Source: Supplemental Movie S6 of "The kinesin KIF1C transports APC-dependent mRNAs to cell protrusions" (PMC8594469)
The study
The authors ask how a class of mRNAs that depend on the APC protein for their localization reach cytoplasmic protrusions of mammalian cells, and test whether the kinesin motor KIF1C plays a part.

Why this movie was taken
It is the KIF1C-depleted condition in a set that also has control, KIF5B and KIF3A siRNAs. A live NIH/3T3 mouse fibroblast, transfected with KIF1C siRNAs, is filmed about 30 min after plating on fibronectin, while spreading. It expresses a reporter mRNA (β-globin coding sequence, 24 MS2 sites, mouse Net1 3′UTR) and MCP-GFP, which binds those sites; green spots are single reporter mRNAs. Left: raw signal. Right: the same signal with accumulated tracks of individual RNA spots overlaid; only tracks longer than 2.5 s are shown, and warmer colours mean straighter (more linear) tracks. Spinning disk confocal, about 6.67 frames per second for 1 min; clock in seconds. Scale bar 5 µm.

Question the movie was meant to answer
How are the reporter mRNAs distributed, and how do they move, in a cell depleted of KIF1C?

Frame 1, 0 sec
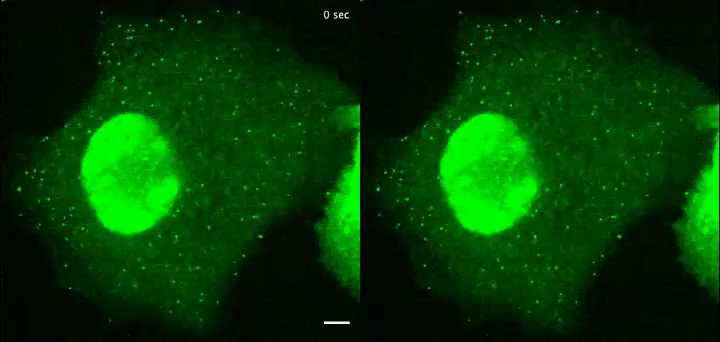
This spreading fibroblast carries a reporter mRNA whose Net1 3′UTR acts as its address label. In other work, APC-dependent mRNAs such as Net1 are carried outward along microtubules, many of them detyrosinated and stable, and accumulate in protrusions, where they can be held near microtubule tips. KIF1C, a kinesin-3 that walks toward microtubule plus ends, which mostly point to the periphery, is a candidate motor. Depleting it tests whether the mRNAs still make long, straight runs outward and still gather at the edge.

MCP-GFP binds the MS2 sites, so each cytoplasmic spot reports a single reporter mRNA. The intense nucleus is mostly unbound MCP-GFP, probably held there by a nuclear localization signal, which keeps the cytoplasm dim enough to resolve single RNAs; its weaker patches may be nucleoli.

At the start, the mRNAs are dispersed through the cytoplasm, from beside the nucleus to the margins. They are somewhat denser at one outer corner and along the edge nearest the nucleus, but no protrusion holds a dense cluster. This fits weakened peripheral delivery or anchoring, though one cell without its control cannot establish that. No tracks have accumulated yet, so how the mRNAs move is still unknown.

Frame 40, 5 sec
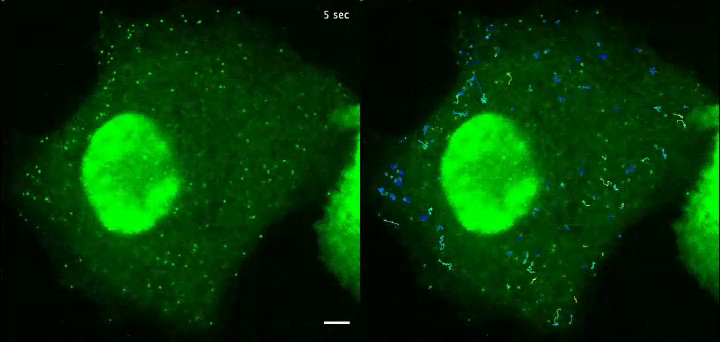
Most of the reporter mRNAs that could be followed are jiggling in place or wandering, not travelling. Over these 5 s their tracks build up as compact tangles or short, bent paths, mostly scored at low to intermediate linearity. The stillest mRNAs sit in the outer corner as pinpoint tangles, where they are probably tethered. The narrow lobe beside the nucleus also holds small tangles, but its mRNAs spread out about as fast as those in the far cytoplasm, consistent with hindered diffusion in both.

Directed motion is not absent. From about 4.5 s, one mRNA leaves its tangle between the nucleus and the nearby margin and runs some 5 µm toward the outer corner at about 3.5 µm/s, still moving as the interval ends. Diffusion is unlikely to carry it so far so fast, so a motor is likely: leftover KIF1C, another kinesin, or dynein on a microtubule of opposite polarity. At the lobe's edge, a second mRNA takes two outward steps of little more than 1 µm, within the first second and near 5 s, too short to assign.

The mRNAs remain dispersed, as expected over so short a time. Scarce straight runs fit reduced KIF1C-driven transport, but the control must show how common they normally are, and the 2.5 s cutoff may miss fast runs.

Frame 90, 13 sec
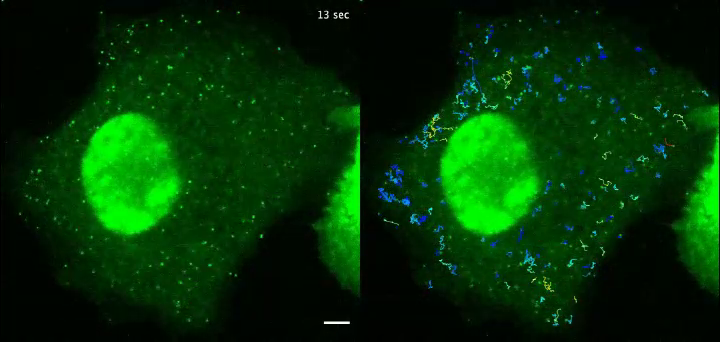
The mRNA that set off toward the outer corner completes its run by about 6.6 s, covering roughly 7 µm at 3–4 µm/s, and stops among the nearly still mRNAs already there. This is the clearest motor-like movement so far, and it goes toward a protruding corner. Its track carries a low linearity score because the score covers the whole track, including the jiggling before the run. It passes close to another mRNA on the way, so a hand-over between two mRNAs cannot be excluded, although a spot advances on both sides of that point.

Most mRNAs keep exploring small patches of cytoplasm instead of crossing the cell. In the outer corner they scarcely move, as if anchored. In the narrow lobe the tangles thicken over nearly the same ground, so mRNAs there roam without leaving. Between the nucleus and the nearby margin, other new tracks are more extended but bend and overlap with no shared direction, so diffusion can explain most of them.

Near the far margin, one mRNA leaves the highest-linearity track so far, curved and only 2–3 µm long. It could be a brief motor run or a chance diffusive excursion.

The mRNAs remain scattered, with no visible build-up at any edge.

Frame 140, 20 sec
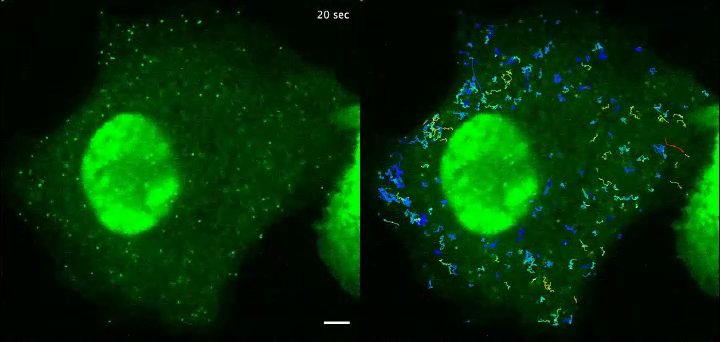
Two reporter mRNAs now travel outward near the far margin, so directed transport toward the edge survives in this cell. The high-linearity track noted at 13 s keeps heading for the edge, from about 3 µm to nearly 7 µm of path if a second track that takes over from its tip at 19.6 s, without a gap, is the same mRNA, as is likely. It gains ground in steps with pauses, about 0.5 µm/s on average, and that persistence weakens the chance-excursion reading. The other mRNA is faster: from 15 to 17 s it covers about 4 µm at 2 µm/s, stops about 1 µm from the margin facing the neighbouring cell and stays there, as if captured at the edge. Residual KIF1C, another kinesin, or dynein on a microtubule of opposite polarity could drive either; the tracks alone cannot say.

These remain exceptions. In the narrow lobe beside the nucleus, most mRNAs still trace tangles, though one makes a looping excursion of 3–4 µm by about 19 s, so confinement there is not absolute. Elsewhere, new tracks are mostly short and bent, and the mRNAs stay dispersed. Whether such runs are rarer than normal needs the control.

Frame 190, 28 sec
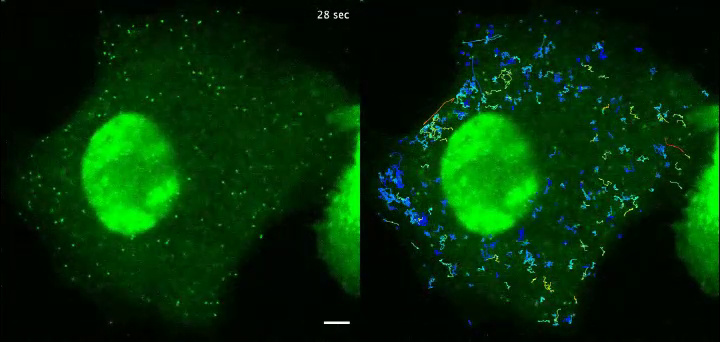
One reporter mRNA makes a long, fast run along the margin beside the nucleus, the clearest sign so far that motor transport persists in this KIF1C-depleted cell. It had been moving toward the narrow lobe since about 19 s, covering some 4 µm; at 20.5 s it turns around and runs roughly 7–8 µm back toward the base of the outer corner by 23 s, at about 3.4 µm/s, almost straight. Reversal along the same edge points to motors of both directions on one cargo, or to neighbouring microtubules of opposite polarity. Neither polarity nor motor can be inferred: dynein, another kinesin or residual KIF1C are possible.

In the outer corner, another mRNA also reverses. After a short trip inward it turns at about 25 s and runs some 7 µm across the corner, at about 4 µm/s, to the margin by 27 s, where it stops. Its low linearity score hides runs in both directions, and its arrival shows that an mRNA can still be delivered to an edge and held there for at least the next second.

The slow mRNA near the far margin has paused. Most other mRNAs still form small tangles, and no edge has gained a dense cluster.

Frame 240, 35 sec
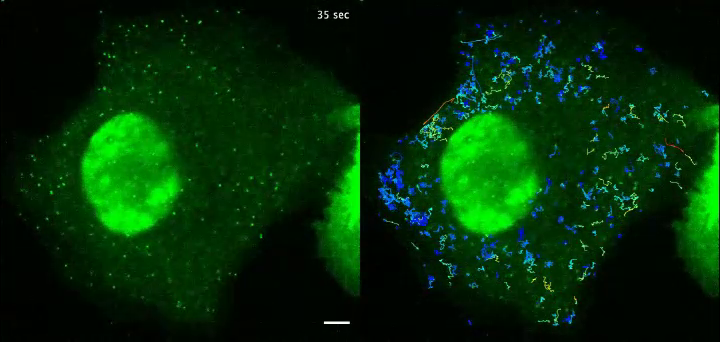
Fast transport continues inside the cell, although the accumulated tracks barely show it. From about 33.6 to 35.1 s, one reporter mRNA crosses the cytoplasm between the nucleus and the far margin, covering roughly 5 µm at 3–4 µm/s, mostly parallel to the nuclear edge and slightly inward. Only the end of this movement was drawn as a track, so the 2.5 s cutoff does hide real runs. Shortly before, from 28.8 to 29.5 s, an mRNA in the same region moves almost 3 µm at a similar speed. Neither goes to an edge, so motor-driven movement here need not mean peripheral delivery.

The mRNA that ran to the outer corner's margin has stayed put for these 7 s, consistent with anchoring. Near the far margin, the slow outward mRNA moves again after its long pause, adding about 2 µm toward the edge between 30 and 33 s. It advances from the tip of the track that began at 20 s, so a single mRNA stepping along a microtubule is the simplest reading, though diffusion could explain so short a step.

In the narrow lobe, tangles fill in over nearly the same ground. The mRNAs stay scattered, so these excursions are not producing visible peripheral enrichment on this timescale.

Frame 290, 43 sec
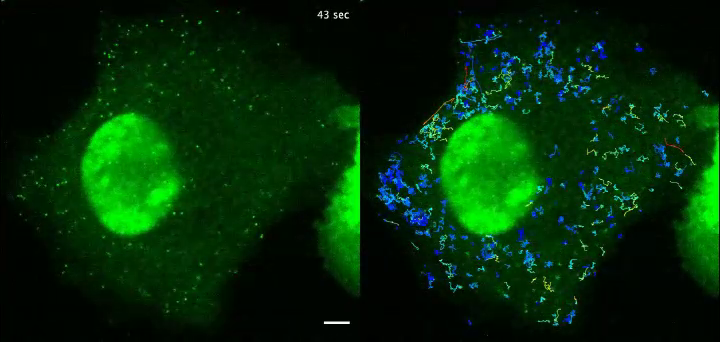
Another reporter mRNA makes a fast, nearly straight run, and this one goes outward. Between about 37 and 39 s it travels roughly 4 µm at about 2 µm/s from the base of the outer corner toward the corner's tip, then stops among the still mRNAs there, some 3 µm from the nearest edge. It sets out where another or the same mRNA had arrived about 2 s before, and within about 2 µm of where the 20–23 s margin run ended. Its path lies just over 1 µm beside that of the mRNA that entered the corner at 5–7 s. These mRNAs are probably using the same microtubule bundle, or parallel microtubules, leading into the corner. If the plus ends point to the tip, a kinesin is the likely motor: residual KIF1C or another member. Without a view of polarity, dynein remains possible.

Elsewhere, the mRNAs behave as before. Tangles in the narrow lobe hold nearly the same ground, new tracks in the rest of the cytoplasm are short or bent, and the far-margin path does not lengthen. The mRNAs remain dispersed, with no dense cluster forming in the corner despite this traffic.

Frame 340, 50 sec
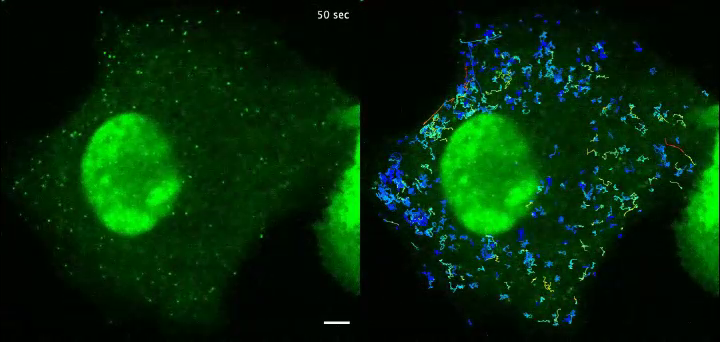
The reporter mRNAs stay in their local-wandering state: none makes a new long, straight run in these 7 s. The margin run, the corner run and the slow far-margin path gain no length, so those directed movements look like brief, isolated episodes rather than steady traffic. New tracks are mainly small, low-linearity tangles, many filling ground already covered in the narrow lobe and beside the nucleus-side margin. There the overlap probably comes from several mRNAs roaming through each patch, because individual mRNAs in these places still shift position within a second or so. True confinement is clearest in the outer corner, where most mRNAs keep the same positions for seconds, as if anchored.

Few tracks cover the cytoplasm just beyond the nucleus, on the side toward the far margin, although faint mRNA spots are present there. The cell is probably thicker here, so mRNAs may diffuse out of the optical section before reaching the 2.5 s cutoff; sparse tracks need not mean sparse mRNA.

The mRNAs remain dispersed, with no dense edge cluster, consistent with weak delivery after KIF1C depletion.

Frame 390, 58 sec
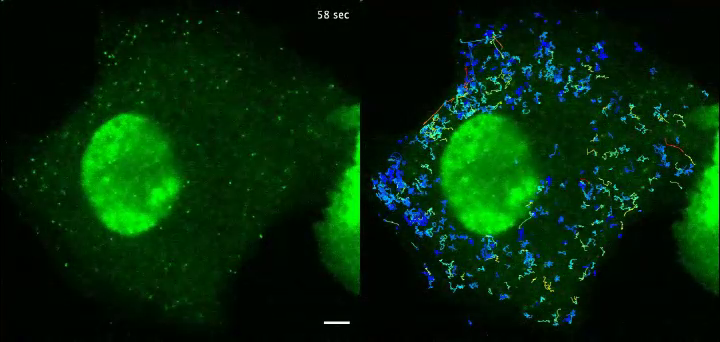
Several reporter mRNAs again make directed runs, while the rest of the population stays local. From about 51 to 52.5 s, two neighbouring mRNAs in the outer corner move side by side toward its tip, one by about 4 µm and the other by 2–3 µm, and stop next to each other roughly 5 µm short of the edge. Starting together and stopping together, they may share a microtubule or run on adjacent ones.

From about 57 to 58 s, another mRNA starts from a tangle on the nucleus's far-margin side and follows the nuclear edge toward the lower lobe, covering some 3.5 µm at about 3 µm/s. One spot can be followed throughout, too fast for ordinary diffusion, so a motor on a microtubule bending around the nucleus is likely. It skirts the nucleus without moving outward, so it gives no evidence of peripheral delivery.

Tangles in the narrow lobe still hold their ground, and no edge has gained a dense cluster. Over nearly a minute, this KIF1C-depleted cell shows dispersed, mostly local mRNAs with infrequent runs, several of them into the outer corner. That fits KIF1C being needed for efficient peripheral transport, but only the control can show what was lost.

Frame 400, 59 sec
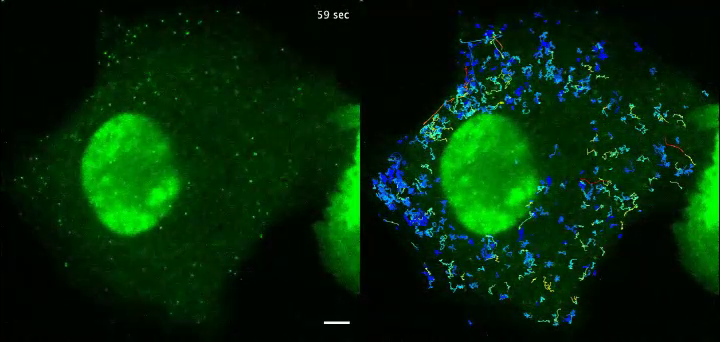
One reporter mRNA makes a quick outward run in the closing second. In the cytoplasm between the nucleus and the far margin it takes a short step away from the nucleus at about 57.5 s, pauses near 58 s, then runs a further 4 µm or so outward at about 3 µm/s, leaving a highly linear track of roughly 5 µm. A single spot can be followed the whole way, and diffusion is unlikely to carry an mRNA that far, that straight, so a motor is probably pulling it along a microtubule. If that microtubule's plus end faces the edge, a kinesin is the likely motor: residual KIF1C or another family member. The run stays well inside the cell and delivers nothing to the margin.

The path around the nucleus does not lengthen, and the tangles in the narrow lobe persist. The movie therefore closes with dispersed, mostly local mRNAs and no dense edge cluster. Outward transport is not abolished by KIF1C depletion, but whether it is rarer requires the control.

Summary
In this spreading fibroblast, MCP-GFP marks single reporter mRNAs whose Net1 3′UTR would, in other work, direct them along microtubules to protrusions. After KIF1C siRNA treatment, the mRNAs are scattered from beside the nucleus to the margins, somewhat denser in one outer corner, and they stay so through 59 s. Most trace compact tangles or short, bent paths, consistent with hindered diffusion. Those in the outer corner and close to the edges barely move, as if anchored.

Directed episodes interrupt this. At 4.5–6.6 s one mRNA runs about 7 µm into the outer corner. Near the far margin, one runs about 4 µm to the edge (15–17 s) and another creeps outward in steps (8–33 s). Two mRNAs reverse: one along the nucleus-side margin (about 4 µm one way, then 7–8 µm back at 3.4 µm/s, by 23 s) and one in the corner, which ends at its margin at 27 s. Others run through the interior (34–35 s), into the corner (37–39 s, and two at 51–52.5 s), around the nucleus (57–58 s) and outward (59 s). Motors therefore probably still move some mRNAs, and a few reach an edge, but no dense edge cluster forms.

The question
The mRNAs are dispersed and move mostly locally. About 40% lie within 5 µm of the edge, no more than the 40% of cytoplasm found there. In the control-siRNA cell (Movie S5), 59% lie in that zone, which is only 35% of its cytoplasm, and mRNAs crowd along the edges; the KIF5B- and KIF3A-depleted cells (Movies S7, S8) also keep dense edges. Straight, fast runs of at least 2.5 µm occur here about 2 times per 1,000 s of mRNA tracking, against about 4 in the control and 3.5–4 in the other two. The loss of edge enrichment is clear in this cell. The roughly twofold drop in runs is suggestive only, with 11 runs counted here and one cell per condition. Both fit KIF1C being needed for peripheral transport; in other work its knockdown reduced long, directed tracks from about 5% in control cells (PMC12002053). More cells and the knockdown level are needed. The 2.5 s cutoff omits brief runs, fading hides dim mRNAs late on, and one minute cannot show how the distribution arose. Remaining runs could use leftover KIF1C, another kinesin or dynein.

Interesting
1. The outer corner keeps receiving mRNAs: two runs into it (5–7 and 37–39 s) lie just over 1 µm apart, the margin run ends near its base, and two more mRNAs enter side by side at 51–52.5 s. They may share a microtubule bundle. Confidence is moderate; imaging microtubules and their growing plus ends with the mRNAs would test this and give polarity.

2. Retention at the edge may survive KIF1C depletion even though few mRNAs get there. Within 3 µm of the edge, mRNAs typically spread only about 0.06 µm² in 2 s, against 0.4 µm² deeper inside, as in the control. A spot at the concave edge between the far margin and the lower lobe holds its place all minute, and mRNAs arriving at edges at 17 and 27 s then stay. I am fairly confident of the immobility, less sure of its cause; thin cytoplasm could also slow them. APC imaging and microtubule depolymerization could test anchoring.

3. Two mRNAs turn around and run back (about 20.5 and 25 s). Opposing motors on one mRNA, or a switch between microtubules of opposite polarity, could explain this. The reversals are clear, the cause is a guess; imaging dynein and kinesins with the mRNA, or inhibiting dynein, would separate these.

